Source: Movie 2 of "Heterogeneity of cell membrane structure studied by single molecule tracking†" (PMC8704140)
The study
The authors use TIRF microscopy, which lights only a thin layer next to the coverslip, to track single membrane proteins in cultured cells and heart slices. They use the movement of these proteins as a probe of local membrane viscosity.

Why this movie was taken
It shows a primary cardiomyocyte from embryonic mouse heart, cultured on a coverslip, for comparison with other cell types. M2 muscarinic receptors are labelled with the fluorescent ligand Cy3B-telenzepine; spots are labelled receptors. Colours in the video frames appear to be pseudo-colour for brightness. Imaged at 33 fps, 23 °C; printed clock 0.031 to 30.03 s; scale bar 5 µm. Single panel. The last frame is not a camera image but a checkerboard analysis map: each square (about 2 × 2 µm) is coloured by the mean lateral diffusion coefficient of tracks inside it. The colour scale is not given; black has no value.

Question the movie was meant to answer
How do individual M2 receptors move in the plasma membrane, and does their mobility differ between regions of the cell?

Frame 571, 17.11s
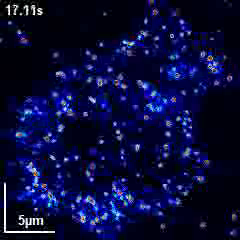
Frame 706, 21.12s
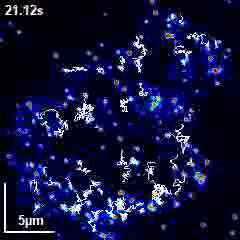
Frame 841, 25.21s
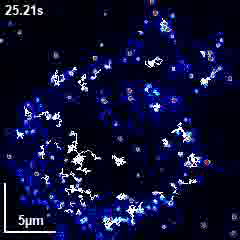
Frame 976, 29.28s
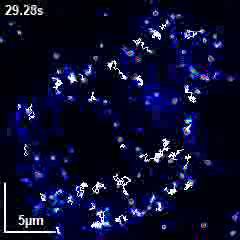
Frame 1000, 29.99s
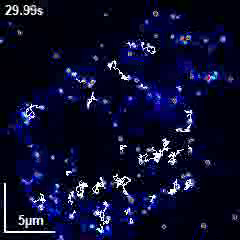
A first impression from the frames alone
A patch well inside the contact keeps its M2 label as if it were a cell edge: possible fold, invagination or hidden boundary that supplies receptors. Seen: as the interior empties, a hazy group persists at this one site (clear at 14.6, 17.1, 19.2, 21.0, 23.8, 26.5 and 27.5 s), with a dip at about 29.3 s and recovery by 29.6 s. It lies near the patch that recurred from 0.8 to 3.7 s. Its glow is diffuse, unlike the sharp isolated spots around it, and it carries few drawn tracks although label is present. Inference: if the rim stays bright because unbleached receptors enter from unlit membrane, an interior site that also stays bright may have its own supply. Candidates are a tubular invagination (perhaps an early T-tubule-like or caveolar fold), a ruffle, or the overlapping border of two cells or lobes. That would make the footprint two membrane sheets meeting at a neck. Alternatives are slower diffusion, closer glass contact, uneven light, or compression turning crowded spots into haze.

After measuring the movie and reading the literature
A lasting receptor patch inside the cell contact
In one cultured mouse heart cell, a spot about 2 µm wide and 3.5–4 µm from the edge keeps its receptor label while the rest of the underside goes dark; one HL1 heart-line cell has three similar spots, but whether fresh receptors arrive there, for example through a fold, is untested.

The cause of this patch could not be tested decisively, because there is no membrane dye, depth image or recovery experiment. Two weaker tests of local supply, run on the video, were not positive: tracked receptors showed no net outflow (3 out, 7 in), and new spots exceeded lost ones by only three, within noise.

The observation itself holds, in one cardiomyocyte. A hazy patch 3.5–4 µm from the edge is slightly brighter than comparable interior at the start and about three times the interior by the end. It fades faster than the rim in the first ten seconds, then at the rim's rate. In three late windows it falls from 50 to 43 while the interior falls from 23 to 14. Masking every stuck spot leaves the contrast in place. It is not video residue: nearly all its pixels change at each step, and it flickers as fast as the rim over a somewhat higher steady haze. Two details of the first report do not stand: the late dip is ordinary, and tracks are scarce only late on.

Three interior sites in one HL1 cell persist in the same way; the strongest is near the rim and another about 14.5 µm from the edge. Two weaker sites appear in a short HUVEC record that has no bright rim. The simulation makes passing clusters, one ending at 2.23 times the interior, but none that rises steadily. It lacks a bright rim, so it says nothing about supply.

Label held in place under ordinary light should bleach, as spots on the glass do. Persistence therefore points to fresh supply or to label that receives less light. The paper explains the bright periphery by receptors arriving from the apical surface; a ventral fold or pocket would extend this inward and would explain the haze. Weakly lit label above the membrane is nearly as likely. A crease at the neck is possible, since a brighter band joins the outline notches, but whether there are one or two membrane sheets could not be decided. The paper's square there is slow while my estimate is not. Nothing identifies a T-tubule, caveola or cell junction.

In what I read and viewed, the paper neither describes nor plots such interior sites. Ventral reservoirs of similar size are known, and membrane topography is known to distort clustering and mobility measurements. What is new is modest: persistent interior label in two cells, and a caution for mobility maps.

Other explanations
1. Label above the membrane, or raised membrane, weakly lit and so slow to bleach (endosomes, perinuclear membrane): about 33%. For: haze, higher floor, few tracks late, no detected outflow. Against: it flickers as fast as the rim, and spots are tracked there. Not excluded.
2. Crease or border between body and upper lobes, or two cells: about 12%. For: the band joining the outline notches is brighter (59-61 vs 28-46 on parallel lines) and includes slow squares. Against: the excess is mainly in the middle and right thirds. One sheet or two cannot be decided: line crossings are no more frequent than in shuffled frames with loose linking and too few with strict linking.
3. Slow diffusion or trapping alone: about 5%. For: the paper's square is low (about 10th percentile). Against: my D is not low (0.161 vs null median 0.128), though crowded links can inflate it; trapped label would still bleach.
4. Uneven light or closer contact: about 3%. More light speeds bleaching; less light would make it dim at the start, which it is not.
5. Codec or chance clustering: about 2%. Simulated chance clusters reach 2.1-2.2, but none rises through every window to 3.0.

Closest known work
Nearest opened: PMC8704140 (source) for mechanism: resupply of unbleached receptors, stated for the periphery. New here: persistent sites in the interior (1 site in 1 cardiomyocyte, 3 in 1 HL1 cell); resupply at them is not shown.
PMC4490354 (Kosmalska 2015, passages read), nearest for structure: ventral membrane reservoirs 0.5-1 µm and dilations about 2 µm wide in adherent cells. Similar size and place; evoked by stretch or osmotic change and seen with a membrane marker.
PMC3605596 (2013, passages read): same label and receptor, including primary cardiomyocytes; M2 evenly distributed and freely diffusing; notes fast exchange with the evanescent field in small slice footprints. No interior patch in the passages read.
PMC11217499 (passages read): membrane topography gives false clusters and underestimated diffusion. No bleaching or supply test.
PMC6325064, PMC10281672: abstracts in search results only.

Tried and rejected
Supply tests, not positive: net flux 3 out, 7 in; births minus deaths +3 vs interior -1.1 ± 2.2 and near-rim 0.6 ± 2.1.
Neck-line crossings: looked abundant at first, matched by shuffled frames; dropped.
Simulation as a supply control: rejected. Its rim is no brighter than its interior after the start (11.7 vs 12.5; an earlier rim value used a poor mask), so it controls for chance clustering only. One of its sites fell to 1.15, then ended at 2.23.
z-scores across movies: the simulation's uniform floor inflates z to almost 10; replaced by persistence at fixed sites.
Second site in the main movie (117,193): reached 2.34, then 1.16-1.40; not persistent.
'Fixed spots' series in a check: picked for being bright over frames 200-700, so biased to survivors (little fading for 12 s); replaced by spots picked early.
Local D: 0.161, disagrees with the paper's slow square; unreliable in crowding.
Absolute bleaching rates: not recoverable. The 29.3 s dip as an event: rejected.

